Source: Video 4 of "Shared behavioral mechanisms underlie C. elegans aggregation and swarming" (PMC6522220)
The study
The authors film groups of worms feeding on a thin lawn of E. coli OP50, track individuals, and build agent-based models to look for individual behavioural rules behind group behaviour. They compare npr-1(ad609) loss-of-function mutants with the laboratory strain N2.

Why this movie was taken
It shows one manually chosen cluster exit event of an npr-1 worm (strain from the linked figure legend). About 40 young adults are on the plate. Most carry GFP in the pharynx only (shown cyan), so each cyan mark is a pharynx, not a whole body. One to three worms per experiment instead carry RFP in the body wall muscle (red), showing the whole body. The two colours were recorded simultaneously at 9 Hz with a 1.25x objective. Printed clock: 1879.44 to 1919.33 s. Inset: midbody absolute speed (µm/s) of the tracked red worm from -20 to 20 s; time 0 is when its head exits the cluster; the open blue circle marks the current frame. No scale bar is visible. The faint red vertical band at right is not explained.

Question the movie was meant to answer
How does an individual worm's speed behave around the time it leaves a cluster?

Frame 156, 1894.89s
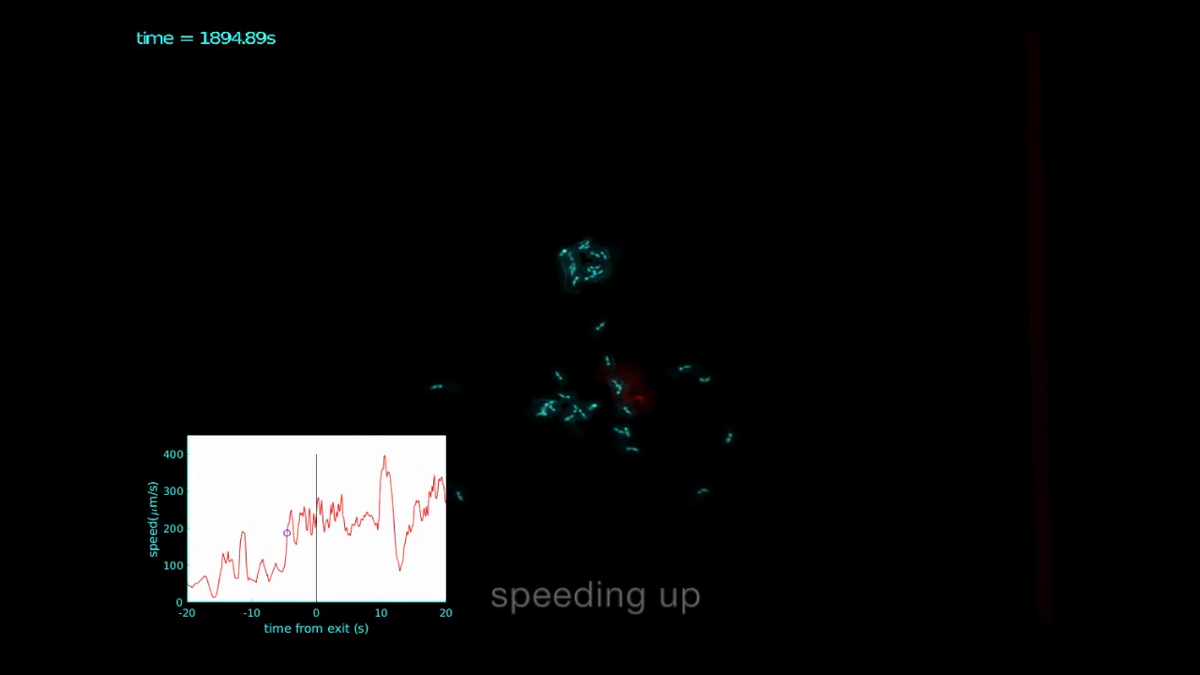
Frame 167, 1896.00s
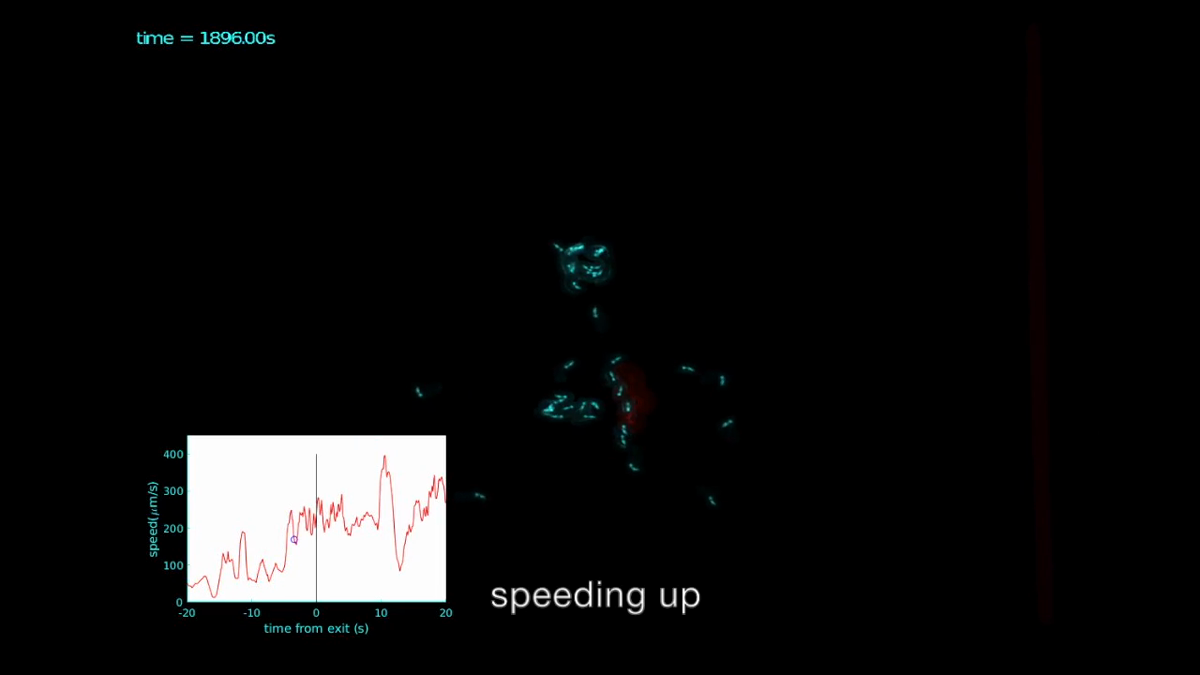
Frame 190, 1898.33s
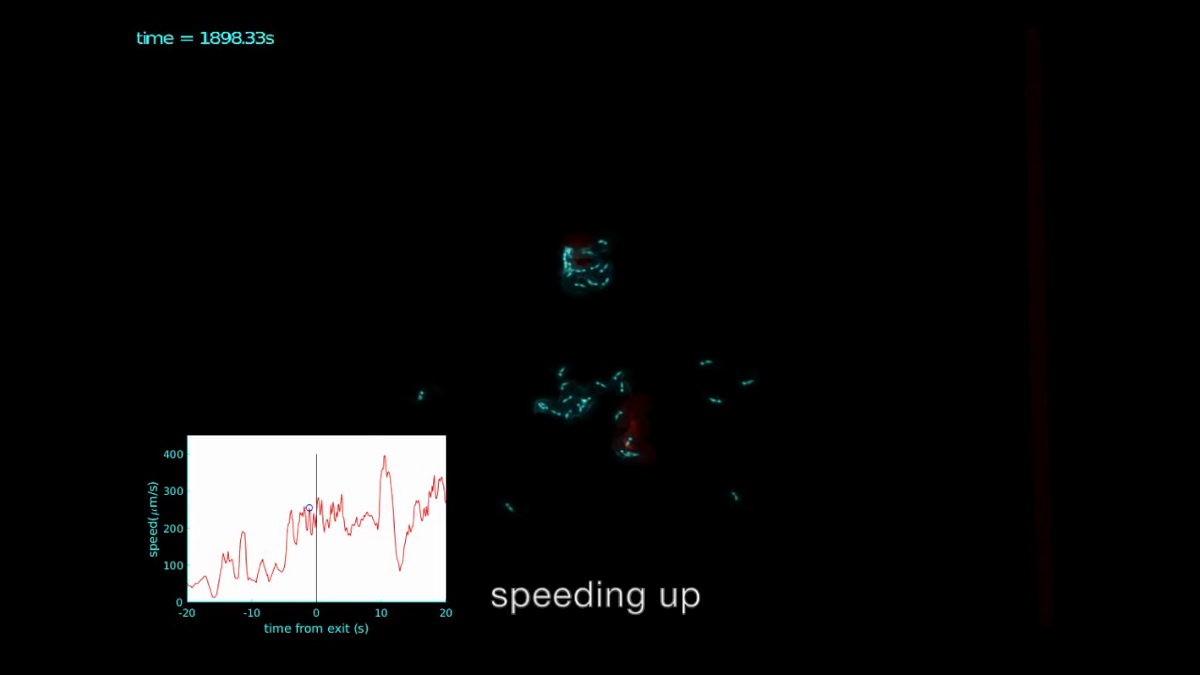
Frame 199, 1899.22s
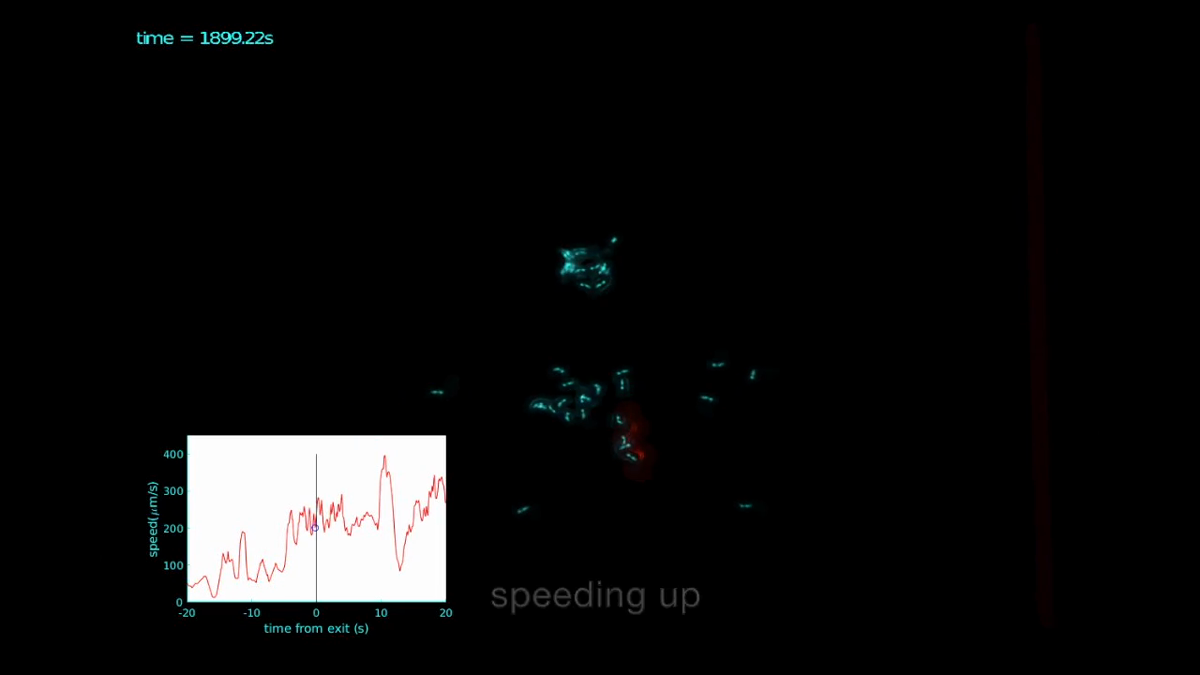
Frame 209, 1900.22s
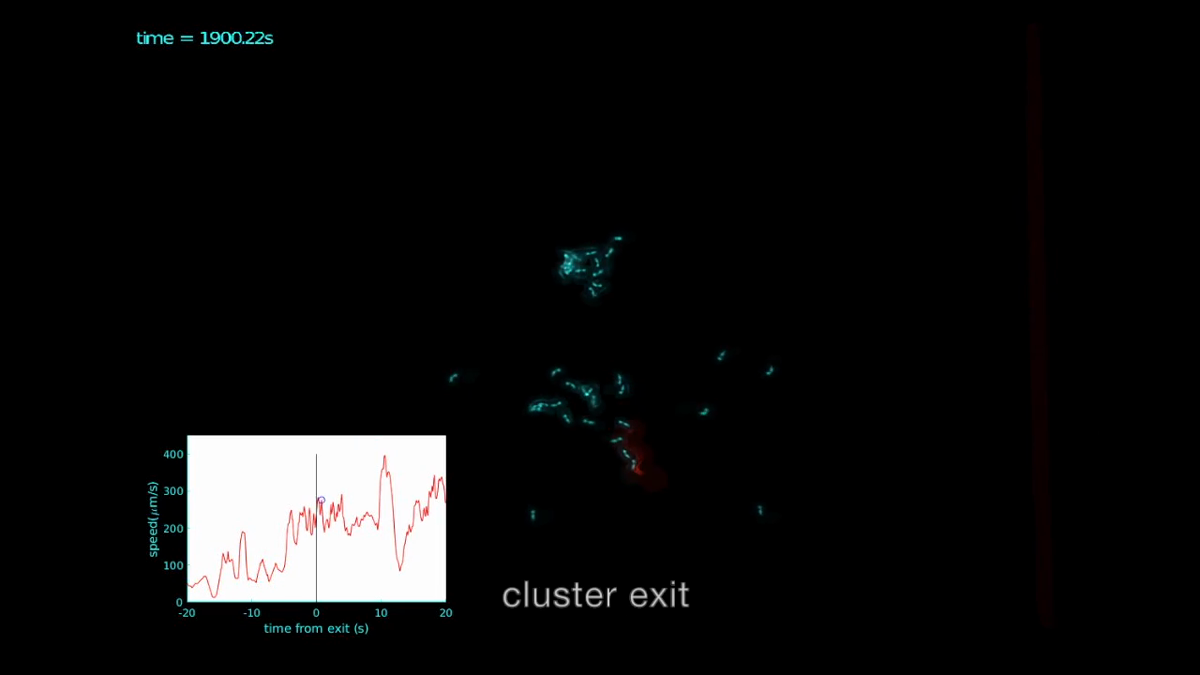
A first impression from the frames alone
The switch to fast crawling comes before the exit, so speed may gate leaving rather than respond to it. Seen: midbody speed more than doubles about 4.5 s before head exit, while pharynges still line the flank, and the head's emergence adds only a small rise. Inference: an internal fast state, or an edge cue already sensed, may drive the exit. That differs from a rule in which speed is set instantly by neighbour contact. Unmarked neighbour bodies limit the estimate of how crowded the worm was at the switch.

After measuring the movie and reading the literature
Worm speeds up before leaving its cluster
In one hand-picked event, a worm at the edge of a feeding cluster more than doubled its crawling speed about four and a half seconds before its head left, while still beside its neighbours, which is the point the authors made with this movie.

What cannot be tested comes first: there is one measurable exit (1 of 1), no other movie opened has a red-worm exit (0 of 2), and nothing manipulates speed. That fast crawling gates leaving is therefore untested.

The npr-1 worm lies along the right flank of a loose cluster, pharynges lined up on its left and open lawn on its right. The first reader saw it speed up before its head emerges. That is correct. The inset has one clear change-point at -4.60 s, from 84 to 222 µm/s; my own tracking of the red body, made without the inset, puts it at -4.70 s with a 2.7-fold rise. Head emergence adds little: 213 before, 240 after.

Pharynx signal within about 0.1 mm does not fall at the step and collapses only at +2.7 s. At wider range, signal within about 0.4 mm fell 38% at -7.5 s, and six-neighbour density fell from about 9 to 3.4 per mm², before the worm sped up. That partly meets the reader's own refutation test. Both wide-range drops before the step were followed by faster crawling (2 of 2), which favours a delayed response to thinning. Yet density does not fix speed: near -16 s, at about the same density, the worm crawled at about 45 µm/s, and it briefly reached 184 µm/s while crowded, without leaving. A chance switch with density-dependent odds still fits best, at about even odds; straightening from a bent posture at frames 157-161 also remains possible.

The source paper says this. Speed changes can occur before entry and exit, are 'neither purely mechanical nor a deterministic response to a certain neighbor density', and suggest probabilistic switching. The movie is titled and captioned to show it, Figure 3D plots this worm among 29 exits, and the model uses stochastic density-dependent switching, so the 'instant rule' the reader argued against is not the authors' rule. Two cautions come from the figure: the mean over exits rises only from roughly -3 s and is about halfway at 0, so this event has a longer lead than average; and the published trace of this worm dips to about 90 µm/s near -3 s, so the inset's plateau is cleaner than the figure's.

The nearest other paper, PMC10752585, finds acceleration before single worms leave a food lawn. Video 3 gives only a weak mirror at entry. What is left as new is one event's lag between density, speed and contact. The observation is real, ordinary and already reported.

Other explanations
1. Delayed response to thinning of neighbours or to an edge cue (oxygen, touch). About 30%. FOR: wider density falls at -7.5 s; 2 of 2 earlier drops were followed by a rise in speed. AGAINST: the first drop, to an equally low level (225 against 210 px), gave only about 100 µm/s; contact-range signal does not fall at the step; only two drops.
2. Mechanical release or uncurling: the worm is bent at frames 140-157 and straighter by 161. About 12%. FOR: coincides with the step. AGAINST: centroid speed stays 2.7 times higher on average until +9 s; contact-range neighbours unchanged. Forces cannot be seen.
3. The lead reflects a late, hand-marked time 0 for a worm already on an open edge. About 8% as the whole account. FOR: open right side throughout. AGAINST: contact-range neighbours stay until +2.7 s.
4. Tracking or interpolation artefact of the inset. Rejected for the step, but plateau shape differs from Fig 3D.

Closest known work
PMC6522220 (source, opened): same event, same observation, essentially same inference. Left as new: only the per-event lag measured here (density -7.5 s, speed -4.6 s, contact +2.7 s; n = 1).
PMC10752585 (Scheer and Bargmann 2023, opened): single worms leaving a food lawn accelerate from about 30 s before leaving, mostly out of a roaming state; lawn-edge head pokes follow about 3 s of acceleration. Same: acceleration before an exit. Differs: food edge, not a worm cluster.
PMC7202895 (opened): oxygen-dependent speed and motility-induced phase separation; no single-worm exits in the passages read.
PMC2762077, PMC3610905 (search listing only): roaming and dwelling states.

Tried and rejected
Automatic tracking of pharynx-only worms to add exits: 0 passed in the main movie, 2 in Video 3, with no consistent step; the detector was not validated on a known exit and the red worm has no pharynx mark, so this is uninformative. Video 2: frame interval too long. Inset artefact: rejected by the independent centroid. Repeated frames: playback-rate effect. Flaw: near -8 s (frame about 121) the red mask merged with a second red blob, inflating neighbour counts there and possibly sharpening the apparent drop at -8 to -6.7 s; six-neighbour density, which does not count within the mask but uses its centre, shows the same fall, starting earlier.

